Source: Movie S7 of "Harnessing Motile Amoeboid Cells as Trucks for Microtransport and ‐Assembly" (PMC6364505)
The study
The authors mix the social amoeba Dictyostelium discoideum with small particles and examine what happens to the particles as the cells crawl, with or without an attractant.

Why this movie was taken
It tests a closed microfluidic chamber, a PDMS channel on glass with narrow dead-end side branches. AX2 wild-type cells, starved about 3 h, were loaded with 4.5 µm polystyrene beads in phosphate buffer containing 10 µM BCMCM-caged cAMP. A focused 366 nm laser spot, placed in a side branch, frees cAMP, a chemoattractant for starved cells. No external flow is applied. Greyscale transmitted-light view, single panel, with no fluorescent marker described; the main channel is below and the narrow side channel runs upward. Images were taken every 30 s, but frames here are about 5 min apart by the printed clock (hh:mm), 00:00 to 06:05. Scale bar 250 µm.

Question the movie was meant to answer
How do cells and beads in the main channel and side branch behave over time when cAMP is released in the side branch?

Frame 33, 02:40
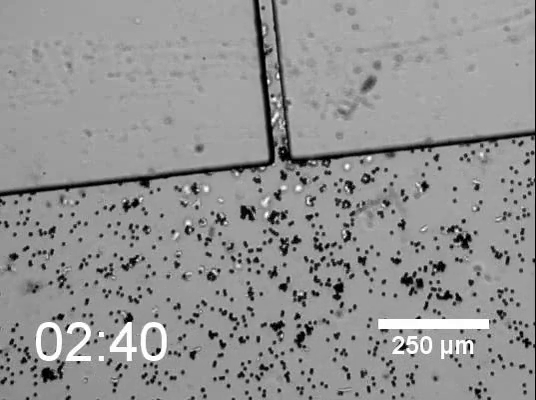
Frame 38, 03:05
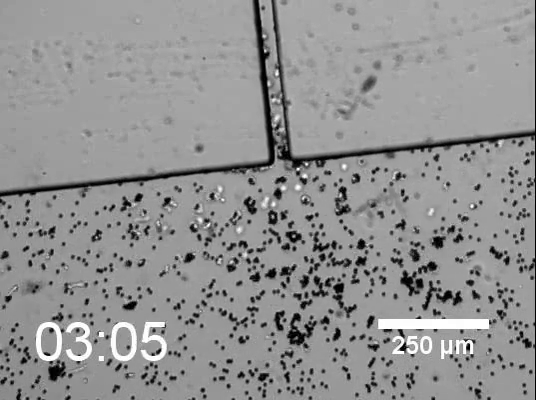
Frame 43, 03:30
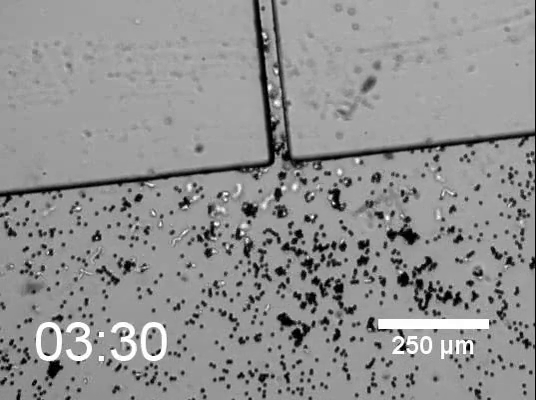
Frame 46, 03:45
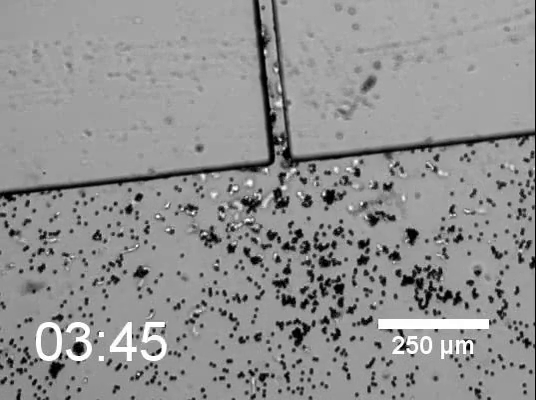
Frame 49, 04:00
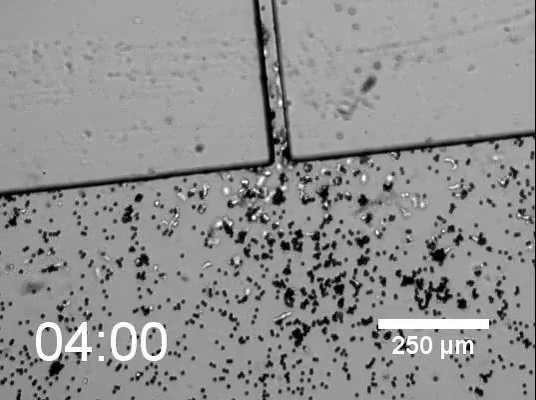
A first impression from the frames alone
A local surge of beads appears in about 20–30 minutes without enough visible carriers. Seen: between 02:45 and 03:15 the area below the mouth becomes clearly denser with single beads and small clumps. Many existing neighbours stay put, and few slender cells are seen arriving. The notes estimate the bead-covered area grew by almost a fifth. Inference: cell hauling in the visible plane may not account for this. Cells may have carried beads on the ceiling or above the focal plane and then dropped them when they rounded, or suspended beads may have settled or been brought by weak convection. If carriers released beads in the arrest zone, this would be an unrecognised route of delivery.

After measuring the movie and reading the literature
A sudden local bead build-up, source unseen
In one movie, the bead-covered area below a side-channel mouth grew by 43 per cent in 40 minutes while the rest of the view barely changed; 83 of 245 newly settled dark spots had no visible cell or moving clump close by, but frames 5 minutes apart cannot show how those beads got there.

Starved Dictyostelium cells were drawn towards cAMP released in a side branch, moving 4.5 µm beads. The first reader saw beads become denser below the mouth from 02:45 to 03:15 with few carriers.

The route cannot be settled here: it needs the original 30-s images, a focus stack and a cell-free channel, none of which is available.

The surge is real, as one event in one movie. Bead-covered area in the zone rose 43% between frames 33 and 41, about 240 beads' worth, with steps up to six times the usual scatter, while the rest of the field changed by under 4%. It holds across thresholds and single-bead size is steady.

The claim of too few carriers must be narrowed. Of 245 persistent new spots, 83 had no bright cell or moving clump within 12 px; in five control windows the share was 5-14%. So unaccompanied arrivals are unusually common. But 162 of 245 were near moving material, more than chance (66% versus 49%), and only 23 were over 20 px away. Most of the gain may be ordinary hauling by bead-covered clumps.

Where the beads came from is inference. Little was lost elsewhere in view, and moving material at the bottom and right edges did not rise in step. That leans towards beads from out of the focal plane (about 40%), closely followed by undersampled hauling (35%) and loose beads moved by drift (20%). Against the vertical route, no overhead beads were detected, although implanted test beads show that the detector misses strong blur. The idea that rounding cells dropped them is not supported: bright rounded cells increased about 45 minutes earlier, and more at left, where no surge followed.

The sister channel movie shows single beads without visible cells shifting about 10-35 µm/min in different directions at different times, beside stationary neighbours. Unseen cells are not excluded. It cannot test the surge, because it images only a strip of main channel. The paper's cell-free control uses 10 µm beads in an open dish.

The paper, its three figures and supplement report hauling and accidental cargo loss, but no surge, ceiling transport or late settling in what was read. Salt-driven colloid gathering in dead-end channels is known without cells, with different particles and gradients.

The finding is mainly a caution about crediting all bead gain near the target to visible trucks. Separately, the scale bar seems nearly twofold too long if beads are 4.5 µm.

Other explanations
1. Ordinary hauling undersampled at 5 min, about 35%. For: 162/245 spots near cells or moving clumps, above random; paper gives 6 ± 2 beads per cell and accidental loss; at the 5-15 µm/min of Fig 1C a cell moves 25-75 µm between frames; a looser filter gave up to 23 'carrier-free' arrivals per interval during visible streaming; bottom strip has a small traffic bump at frames 33-35 and 8 arrivals at frame 36. Against: about 240 beads needed from outside the field with no sustained edge traffic; in the streaming control only 8/149 lacked a carrier under the stricter filter.
2. Loose beads moved by weak drift, or knocked loose and resettled, about 20%. For: in s009 single beads with no visible cell shift 13-46 px per 40 s (about 10-35 µm/min), leftward in frames 485-497, rightward in 655-667, beside stationary neighbours. Only 21 links from 103 transients, so no flow speed is claimed; unseen cells are not excluded. Carrier-free single transients also rise in the main surge (8-12 per frame, frames 36-39). Against: touching sides not significantly biased (120 contacts, Rayleigh p 0.14); left and bottom unchanged, so a channel-wide drift or jolt does not fit.
3. Focus, threshold or clumps flattening, about 5%: focus excluded; flattening cannot give isolated new singles but could add area.

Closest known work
PMC6364505 (opened, nearest): same experiment; hauling, 6 ± 2 beads per cell, accidental loss. Left as new: one quantified local surge, a third of its new spots without a visible carrier. The route is not established.
PMC9933534 (opened by passages): 1 µm polystyrene driven into dead-end PDMS channels by salt gradients, without cells; differs in particle size, imposed salt gradient (10 versus 0.05 mM NaCl) and place of gathering (inside the dead end).
PMC9686125 (abstract only): colloid gathering in microgrooves by salt gradients.
PMC9197732 (abstract only): review of Dictyostelium adhesion.
Six searches found no paper on amoebae dropping beads from a ceiling.

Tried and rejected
Focus or threshold artefact: rejected. Overhead-blob detector: no excess, but implants show it is blind to strong blur. Background dimming beforehand: none. Weak-texture cell detector: saturated near random points, discarded. Stacking side: no significant bias. Travelling front: none resolved at 5 min; y-strips half-rise mostly at 36-37. Cell rounding as trigger: not supported, left side rounds too without a surge. Edge influx: no sustained rise.

